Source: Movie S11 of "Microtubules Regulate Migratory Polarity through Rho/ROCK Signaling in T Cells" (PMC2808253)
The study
The authors treat T cells with drugs that act on microtubules or on ROCK kinases (targets of RhoA), film them on a surface coated with the integrin ligand ICAM-1, and compare their shape and movement.

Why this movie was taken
It is the combined-treatment condition, to be compared with nocodazole alone (Movie S10) and Y-27632 alone (Movie S12). CCRF-CEM cells (a human acute T lymphoblastic leukaemia line) were given 10 µM Y-27632 (ROCK inhibitor) for 30 min, then 20 µM nocodazole (depolymerises microtubules) for 10 min, plated on ICAM-1 and stimulated with 1 nM of the chemokine CXCL12. The label "noco+Y" means both drugs. Single panel, greyscale transmitted light (looks like phase contrast; not stated), no fluorescent marker. White arrows were added by the authors to point out example cells. One frame every 15 s; printed clock 0 to 1185 s. Scale not given.

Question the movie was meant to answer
What shape do T cells take, and how do they move, when both drugs are present?

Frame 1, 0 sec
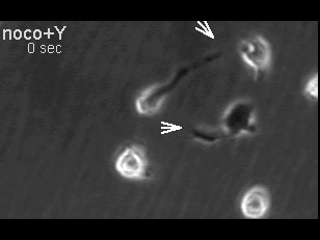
These T cells crawl by coupling integrin adhesion to a polarised cytoskeleton. In T cells generally, CXCL12 acts through CXCR4 to activate the integrin LFA-1, which grips ICAM-1; actin polymerisation pushes the front out, while RhoA, ROCK and myosin II contract the rear and help it detach. Microtubules restrain this contraction, partly by holding the RhoA activator GEF-H1 inactive, so depolymerising them with nocodazole can raise RhoA–ROCK signalling, contract the cell and make its surface bleb; in endothelial cells Y-27632 blocks that blebbing (PMC7339229). Blocking ROCK as well asks whether such contraction needs ROCK, and what shape and movement remain without microtubules.

The population is already mixed at the start. Both arrowed cells are strongly elongated: one has a thick, refractile body drawn into a slender process several body-widths long, and the other a dark, probably flatter and well-spread body with a shorter process. So at least some cells can hold long extensions with both drugs present, which suggests that intact microtubules are not strictly required, although drug-resistant microtubules cannot be excluded. Their neighbours are compact and bright-edged, as expected of thicker, less spread cells. One frame cannot show whether each process is an advancing protrusion or a tail that failed to retract; the direction of movement will decide.

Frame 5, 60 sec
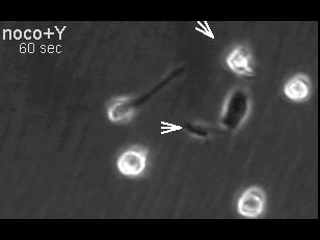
The first arrowed cell is migrating, and its long process is a trailing tail: the body advances about one body length in the minute while the tail tip follows steadily, ending slightly closer to it. The tail also loses its kinks and thickenings, which suggests that it is pulled taut. With both drugs present, the rear can therefore still let go of ICAM-1, but it remains drawn out. Probably forward traction, or residual ROCK-independent contraction, peels it free without efficiently shortening it.

The second arrowed cell barely travels. Its body lengthens away from its process, whose tip creeps outward, so the link between them thins. Its two ends are probably pulling against each other, though which one leads is still unclear. A small projection on its body retracts within 15 s.

The cell above it repeatedly extends and withdraws short processes, so its cortex remains dynamic. One rounded cell also shifts, but loose attachment could explain that; other rounded cells stay nearly still, arguing against whole-field drift.

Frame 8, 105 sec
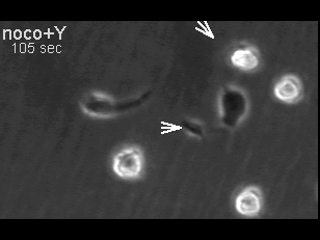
The first arrowed cell now retracts its tail faster than its front advances. The tail tip travels about one and a half times as far as the front, and the tail shortens by roughly a third, so the earlier remark that the rear is not efficiently shortened needs softening. The front surges, nearly pauses, then surges again as the body compacts and re-extends, while the tail tip follows more evenly. Front extension and rear release therefore look only loosely coupled. Shortening probably uses elastic recoil and residual ROCK-independent myosin contraction.

In the second arrowed cell, the link thins until it can no longer be seen, leaving the outer piece almost in place while the body broadens. The tether may have snapped, or be too thin to resolve; any recoil is slight. Strong integrin adhesion at the outer piece could explain why it stays.

The cell above spreads, then rounds up within 15 s. Rounding thus remains possible with both drugs present, through residual contraction or lost adhesion.

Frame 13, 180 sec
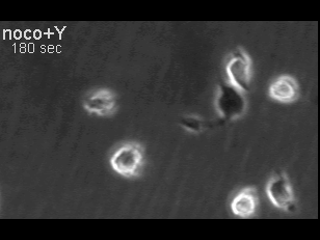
The first arrowed cell finishes retracting its tail and becomes compact, so the loose coupling between front and rear now shows as a stall. Its front gains slightly until about 135 s, then stops and slips back, while the tail keeps shortening until it merges into the body. Loss of front traction, or a contraction that still works without ROCK, could both explain this. Long tails are therefore reversible with both drugs present.

In the second arrowed cell, the link becomes visible again at 120 s and, after fading, at 165–180 s, so the suggestion that it snapped was probably wrong: a fine tether likely persisted, varying in thickness or focus. The outer piece remains anchored while the body rounds.

The cell above respreads, elongates and touches that body; whether the contact affects either cell is unclear. A newcomer from the right travels roughly a body length in a minute while its neighbours barely move. It carries a small dark knob but no long tail, so movement here does not require extreme elongation.

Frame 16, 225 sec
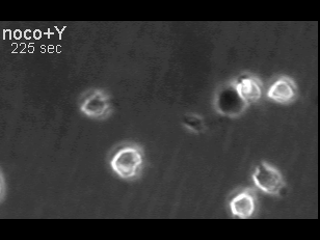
The newcomer migrates by repeatedly pushing out a front and pulling the body in behind it. Its dark, probably thin front lobe advances across a waist at 195–210 s, then the thicker rear follows and the cell broadens, gaining about half a body length in all. The small knob keeps pace at the rear, so it is probably a short tail remnant. Front–rear polarity and rear release therefore persist here with both drugs present, without a long tail.

The cell above the second arrowed cell slides along that cell's flank. A slender process at its leading end appears at 195 s and is gone by 210 s; the rear then draws in and the cell becomes compact and bright. This again suggests residual contraction, although lost adhesion or crowding could contribute.

The second arrowed body smooths and rounds. Its tether fades almost completely, yet the outer piece barely moves, so whether they remain connected is again uncertain. The first arrowed cell stays compact, with no new tail.

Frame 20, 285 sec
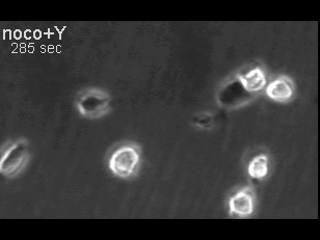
The second arrowed cell pulls its anchored outer piece inward, the best evidence yet that the two remain connected. The tether darkens at 240 s, and by 255 s the piece has slid about half its length toward the body before largely stopping. A brief slip of integrin adhesion under tension could explain this stepwise movement. From 270 s the rounded body elongates away from the piece along its bright neighbour, so the piece now looks more like a poorly released rear than a front. That neighbour rounds, then shifts in the same general direction, so contact may influence either cell.

The newcomer collapses from a spread shape into a small, very bright cell by 270 s, then expands slightly. Its rear knob moves farther than its body, drawing in beneath it. Contraction persisting without ROCK activity, or lost adhesion, could produce this.

A cell entering from the left advances along its length, moving most clearly after 255 s, while several compact cells barely travel. Both drugs therefore still leave this population mixed.

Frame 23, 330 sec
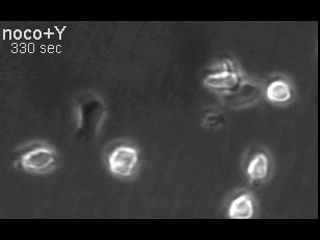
The cell that entered from the left now makes a full protrude-and-follow cycle, like the newcomer's earlier. A dark, probably thin front lobe spreads out by 315 s, then the body draws in behind it by 330 s, with a small remnant at the rear. It gains about a body length, so front–rear polarity and rear release again work with both drugs present.

The first arrowed cell, which lies just above it and has stayed compact and almost in place since its tail retracted, ends its stall. After 300 s it re-spreads: it tapers, darkens and extends toward the cells below, while its opposite end narrows. The new front points roughly at a right angle to its first path, so the cell repolarises rather than simply resuming. A retracted cell can thus re-elongate, probably through actin-driven protrusion that needs neither ROCK nor intact microtubules.

The second arrowed cell's outer piece makes another inward step, mostly between 300 and 315 s, then slows and rounds, while the body flattens away from it. This strengthens its reading as a poorly released rear. The bright neighbour reverses, extending several fine processes and sliding across that body, so its previous shift was not lasting; overlap blurs their boundary.

The rounded cell beside them and the newcomer barely travel.

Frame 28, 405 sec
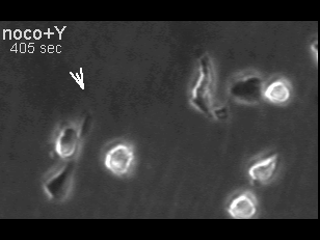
The first arrowed cell grows a second long tail, and this time the movie shows how one forms with both drugs present: its front outruns its rear. A broad, probably actin-driven lobe pushes past the cell that entered from the left, gaining more than a body length by 390 s before slowing. The rear tip, marked by the new arrow, creeps only about a fifth as far. The material between thins from 375 s, leaving a dark tail on a barely visible link, and by 405 s the cell is nearly three compact-cell diameters long, much as it was at the start. Protrusion and polarity therefore persist, while rear release lags, probably because contraction without ROCK only weakly opposes LFA-1–ICAM-1 adhesion.

The cell from the left meets it at about 345–360 s, rounds, then turns and slides along the tail in the opposite direction; contact probably redirects it.

The second arrowed cell's bright neighbour separates, rounds, then between 375 and 405 s stretches into a long ribbon reaching the outer piece, which has crept slightly inward. The newcomer rounds, then tapers to a point away from its knob, perhaps repolarising.

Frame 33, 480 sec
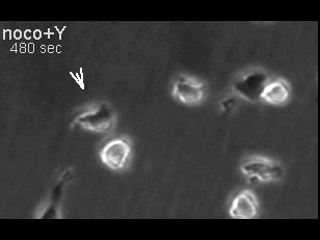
The rear of the first arrowed cell now catches up. After creeping until 405 s, its tail tip slides along the cell's axis by about a third of a body diameter every 15 s, while the front gains little up to 435 s. The barely visible link becomes a continuous, straight tail. The neighbour sliding along it hides the tip at 420–435 s, but the tip has clearly moved on by 450 s, when the body has thickened, and it keeps sliding as the front then leaves view with the tail still long. Rear release is therefore delayed rather than absent, probably as LFA-1–ICAM-1 bonds yield to traction, recoil or residual myosin contraction without ROCK.

The cell that slid along the tail pauses near where its tip had been, then repolarises at roughly a right angle. A dark, probably thin lobe leads and a small remnant trails, so steering survives both drugs.

The ribbon-shaped neighbour pulls away from the outer piece and halves in length, becoming compact by 480 s. The outer piece is not dragged along but creeps toward the second arrowed body, further evidence that it belongs to that cell. The newcomer re-spreads in place over its stationary knob, so shape change alone does not produce travel.

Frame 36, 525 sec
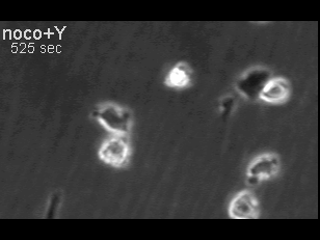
The cell that had repolarised now keeps changing which side protrudes. By 495 s its dark, probably thin lobe points at roughly a right angle to its earlier front; it then stretches toward the rounded neighbour, touching it by about 510 s, while the first lobe draws back. By 525 s the cell is broad against that neighbour, which stays put. The small remnant keeps following, so rear release continues while the front loses a stable direction. Competing actin protrusions could explain this, though contact may also steer it.

The former ribbon cell rounds into a small, very bright body while shifting about half a body length farther from the outer piece. Residual contraction or lost adhesion could produce this.

The newcomer pivots and shortens over its nearly fixed knob, so that attachment probably restrains it. The second arrowed cell's outer piece darkens and elongates but barely advances: its inward creep has paused. The first arrowed cell's tail stays long and straight, and its tip still follows but slows by about half after 495 s, so extended tails and forward travel still coexist while the pace of rear release varies.

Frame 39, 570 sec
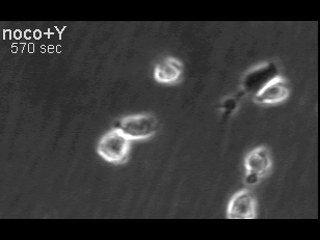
The repolarised cell changes direction yet again and glides off along its rounded neighbour, which barely moves. It first compacts with little front gain, then after 540 s its front surges away, carrying it roughly two-thirds of a body length. The rear remnant follows at a nearly constant pace throughout, repeating the loose front–rear coupling of the first arrowed cell. Its earlier contact thus did not hold it, and actin protrusion probably restarted on a freer side.

The second arrowed cell's body narrows and extends slightly away from its outer piece, and by 570 s a beaded tether visibly joins them. This strongly supports a continuous cell held by a poorly released rear. The piece rounds but hardly advances; its fine spikes may be retraction fibres, implying lingering adhesion.

The very bright former ribbon cell re-spreads by 555 s while drifting farther away, so its rounding was transient. The first arrowed cell's tail tip picks up speed slightly and leaves view, so its second tail is never seen to be fully absorbed. The newcomer still pivots over its fixed knob.

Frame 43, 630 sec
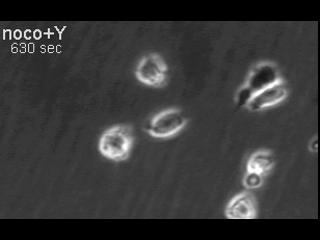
The second arrowed cell finally draws its rear in almost completely. The outer piece slides steadily until about 615 s, then slows as it reaches the body, absorbing the tether, while only one of its fine spikes remains clear. The body rounds but hardly travels, so forward migration is not what shortens this tail. Elastic recoil or residual contraction without ROCK probably shortens it once integrin adhesions yield. This is strong evidence that the piece was a delayed rear, still part of the cell.

The repolarised cell leaves its rounded neighbour and travels nearly a body length without turning sharply. Its front and rear remnant advance by similar amounts, so front–rear coupling can be good with both drugs present, and its earlier loose coupling was not fixed.

The former ribbon cell briefly shows fine spikes on one side, then moves that way, fastest after 615 s, and broadens. The newcomer stays held at its knob, which becomes round and bright-rimmed; rounding up or swelling could explain this, as could a focus change.

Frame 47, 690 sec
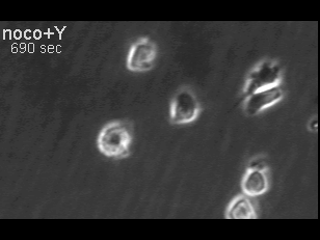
The newcomer probably reverses its polarity by moving its contents into its own rear. The knob that had held it stays attached and begins to swell by 660 s. By 690 s it is body-sized, while the former body shrinks to a small dark remnant at the opposite end. This exchange suggests that the two are continuous cytoplasm, so the knob was more than the short tail remnant I first proposed. Pressure or contraction persisting without ROCK, or actin-driven spreading of the knob, could drive the transfer.

The repolarised cell advances its front by 645 s, then nearly stalls while its rear draws in steadily and the cell shortens. By 690 s a dark, probably thin lobe points along a new direction and the rear remnant is no longer distinct. Steering thus again follows a pause and compaction.

The second arrowed cell absorbs its outer piece into a ragged-edged body; a faint residual spike suggests lingering adhesion. The former ribbon cell shifts about half a body length, fastest between 645 and 660 s.

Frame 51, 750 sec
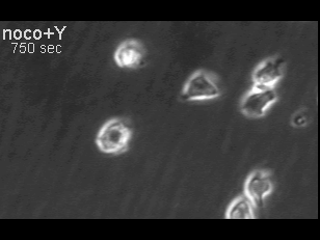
The newcomer completes its apparent polarity reversal: its former body, reduced to a dark remnant, is absorbed between 705 and 720 s. By 750 s a narrow process emerges from the opposite end, along the flank of its neighbour. This supports one continuous cell, though whether the process will lead is unclear.

The cell I take to be the repolarised one pauses its elongation again before turning. It rounds up by 720 s, stretches abruptly into a crescent by 735 s, then bulges broadly between its two ends into a triangle. It gains most of a body length, with a small dark rear knob following. Actin protrusion probably restarts on one flank, so the front relocates easily while rear release continues.

The upper cell, probably the former ribbon cell, drifts less than half a body length and rounds into a very bright body by 750 s, leaving a dark knob on its trailing side; residual contraction or lost adhesion could explain this. The second arrowed cell and its neighbour draw apart to a narrow contact, and the faint spike is gone.

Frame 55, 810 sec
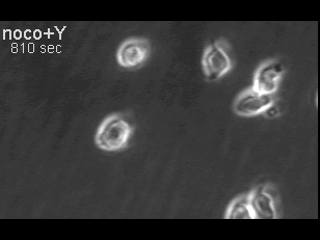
The cell I take to be the repolarised one turns its side bulge into a working front and moves about a body length along a new path. It advances modestly until about 780 s, then surges as the triangle narrows into a kite with a faint, probably thin lobe ahead. Its rear knob covers nearly the same distance, moving fastest at the end, so front and rear are well coupled despite both drugs.

The newcomer answers the earlier question: its narrow process does lead. The process broadens into the body by 780 s, and the cell then slides past its neighbour in that direction, with the rear following after a short delay. Its reversed polarity therefore supports travel.

The upper cell stays very bright until 795 s, then flattens almost in place, so rounding is again transient. The second arrowed cell and its neighbour change shape but keep their contact. A small round body reaches the lower cell of that pair; it could be a drifting fragment, or a piece pulled in by an unseen tether.

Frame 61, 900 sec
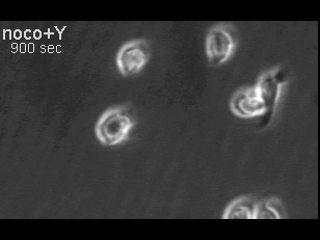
The second arrowed cell, the upper member of the touching pair, compacts and then abruptly elongates. It darkens and lengthens by 840 s and is smooth and round by 870 s. Between 885 and 900 s it stretches past its neighbour below, roughly doubling its length, with a dark knob at the far end. So the cell that spent minutes absorbing an anchored rear is again strongly elongated. Fast actin-driven spreading, released after a pause, could explain this with both drugs present. Which end leads is unclear. The neighbour rounds in the same step, perhaps because contact pushes or relaxes it.

The small round body separates from the neighbour, touches the pair again and separates again, which fits a loose or loosely tethered fragment. By 900 s the elongated cell obscures or has absorbed it.

The repolarised cell advances roughly half a body length, slower than during its earlier surge. It alternates between tapered and rounded shapes while its rear knob follows and becomes less distinct, so front and rear remain coupled. The former ribbon cell and the isolated rounded cell barely travel.

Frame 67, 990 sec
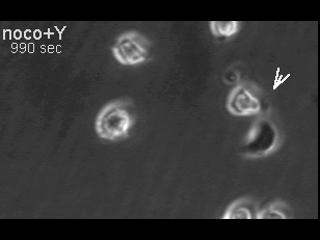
The second arrowed cell answers which end leads: it migrates away from its dark knob and past its neighbour, and so trails a rear for a second time. Its lower tip spreads from 915 s into a dark, probably thin lobe, while the knob end draws in. By 945 s most of the body has streamed past the neighbour. The knob then nearly stalls on that neighbour's flank as the body moves on, leaving only a faint link by 990 s, near the new arrow. The front meanwhile bends sideways into a broad crescent. Actin-driven protrusion and steering thus persist with both drugs, while rear release again starts well and then lags, probably held by integrin adhesion or by the contact itself.

The small round body reappears beside the neighbour from 945 s and moves away from it, so it was probably obscured, not absorbed.

The repolarised cell, leaving at the upper edge, travels over half a body length with its knob following. The compact former ribbon cell tapers at 960–975 s, then withdraws that process, with little net travel.

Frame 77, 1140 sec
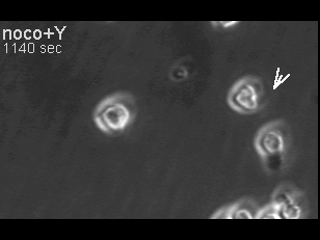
The second arrowed cell now abandons its sideways front, shortens, and builds a new one. By 1035 s the crescent has compacted back toward the stalled knob, which was still attached to the neighbour's flank; by 1065 s the knob is absorbed, so this second rear is taken in within about a minute, far faster than the first. Because the body withdraws toward its rear, elastic recoil or residual contraction without ROCK probably helps once adhesion yields, rather than forward traction alone. The cell then darkens into a diamond by 1095 s and briefly puts out a thin side process. Its far end wins: by 1140 s a dark, probably thin lobe leads away from the neighbour. This repeats the sequence of compaction followed by repolarisation, and net travel is small.

The former ribbon cell near the upper edge now migrates more than half a body length out of view without a visible long tail. The small round body travels steadily away while the cells beside it stay put; this weakens the tether idea, and it may be drifting or self-propelled. A textured cell enters and joins the lower cluster.

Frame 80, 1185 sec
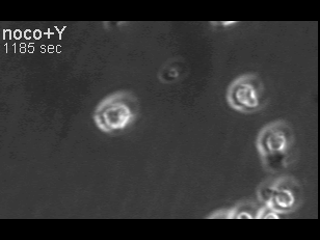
The cell that had just built a new front widens it without gaining ground. Its dark, probably thin lobe fans into a wedge by 1170 s, then draws back slightly, leaving a fine spur on one side, while the body barely shifts. Actin protrusion thus continues with both drugs present, but probably without enough adhesion or sustained polarity to turn it into travel.

The textured cell in the lower cluster does move: its dark lobe swings to one side, mostly between 1155 and 1170 s, and its body follows by up to half a body length while still touching the cell below. The rounded neighbour and the isolated rounded cell stay in place.

The small round body jumps away by 1155 s and then partly returns, so my "steady travel" no longer holds; loose drifting fits better than self-propulsion.

The movie ends with a mixed population: rounded, stalled and migrating cells coexist, and long tails have been seen but are reversible. Comparison with the single-drug movies is needed to assign each effect.

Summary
T cells crawl by coupling actin-driven protrusion, LFA-1 grip on ICAM-1 and rear release, which normally relies on RhoA–ROCK–myosin contraction. With microtubules and ROCK both targeted, these cells still polarise and move, but front and rear are often poorly coordinated. The authors' arrows mark the same two cells twice, so long tails recur in one cell. The first arrowed cell migrates with a long tail, retracts it and stalls (0–180 s), stays compact until about 300 s, then repolarises at a right angle and draws out a second tail as its front outruns its rear (345–405 s); the tail then slides after it and leaves view (by 570 s). The second cell barely travels while its anchored rear creeps inward in steps and is absorbed at about 615–690 s; later it streams past its neighbour, leaves a rear behind again, withdraws and rebuilds a front with little net travel (900–1185 s). Other cells advance with no long tail, and one turns repeatedly, often after compacting (480–810 s). The newcomer apparently reverses polarity (630–810 s). Some cells stay rounded throughout.

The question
T cells given both drugs take mixed, changeable shapes: long-tailed (0, 405 s), rounded (285 s), compact and polarised (810 s), or with a thin lobe (1185 s). Movement is intermittent protrude-and-follow migration with pauses, turns and variable rear release. Rounding and long tails are both reversible. In Movie S10 (nocodazole alone) most cells stay compact, often with small knobs, probably blebs, that come and go; one extends a thin process from a body that hardly moves. Clusters of such knobs are not obvious here, where fronts are mostly smooth dark lobes. The fastest tenth of 2-min displacements is about 1.0 cell diameter here and 0.5 in S10, although typical values are similar (0.2). The single cell in Movie S12 (Y-27632 alone) keeps a ruffling front and long tail for over 20 min, which the tails here resemble, though they retract sooner. This suggests that ROCK inhibition restores front protrusion and favours long tails without microtubules, as in the authors' Movie S8, where Y-27632 added after nocodazole stops blebbing. Few cells are compared, the untreated movie (S1) differs in contrast, and neither drug's action is verified here.

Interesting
1. The newcomer's anchored rear knob swells as its body shrinks, and the cell then leads from a new process (630–810 s). Cytoplasm may flow through a narrow neck to reverse polarity. I am moderately confident of the transfer, less of its cause. Test: image a cytoplasmic dye, a membrane marker and F-actin together.

2. Rear release can be stepwise (second arrowed cell, 240–690 s) or late but sustained (first arrowed cell, 405–480 s), and differs between two episodes in one cell. Adhesions may yield to elastic recoil, ROCK-independent myosin contraction, or calpain, whose inhibition also leaves T cells on ICAM-1 with long attached tails (PMC2994845). I am confident of the motion, unsure of the cause. Test: image LFA-1 and myosin light chain while adding blebbistatin or a calpain inhibitor, or varying ICAM-1 density.

3. Several cells compact before building a front elsewhere (for example 180–330, 660–690, 1035–1140 s). Compaction may reset polarity, or merely coincide with lost adhesion or contact; losing microtubules may contribute, since dendritic cells without them often change direction (PMC7265309). My confidence is low to moderate. Test: track many isolated cells with and without drugs, using an actin or Rac reporter, and ask whether compaction predicts turning.

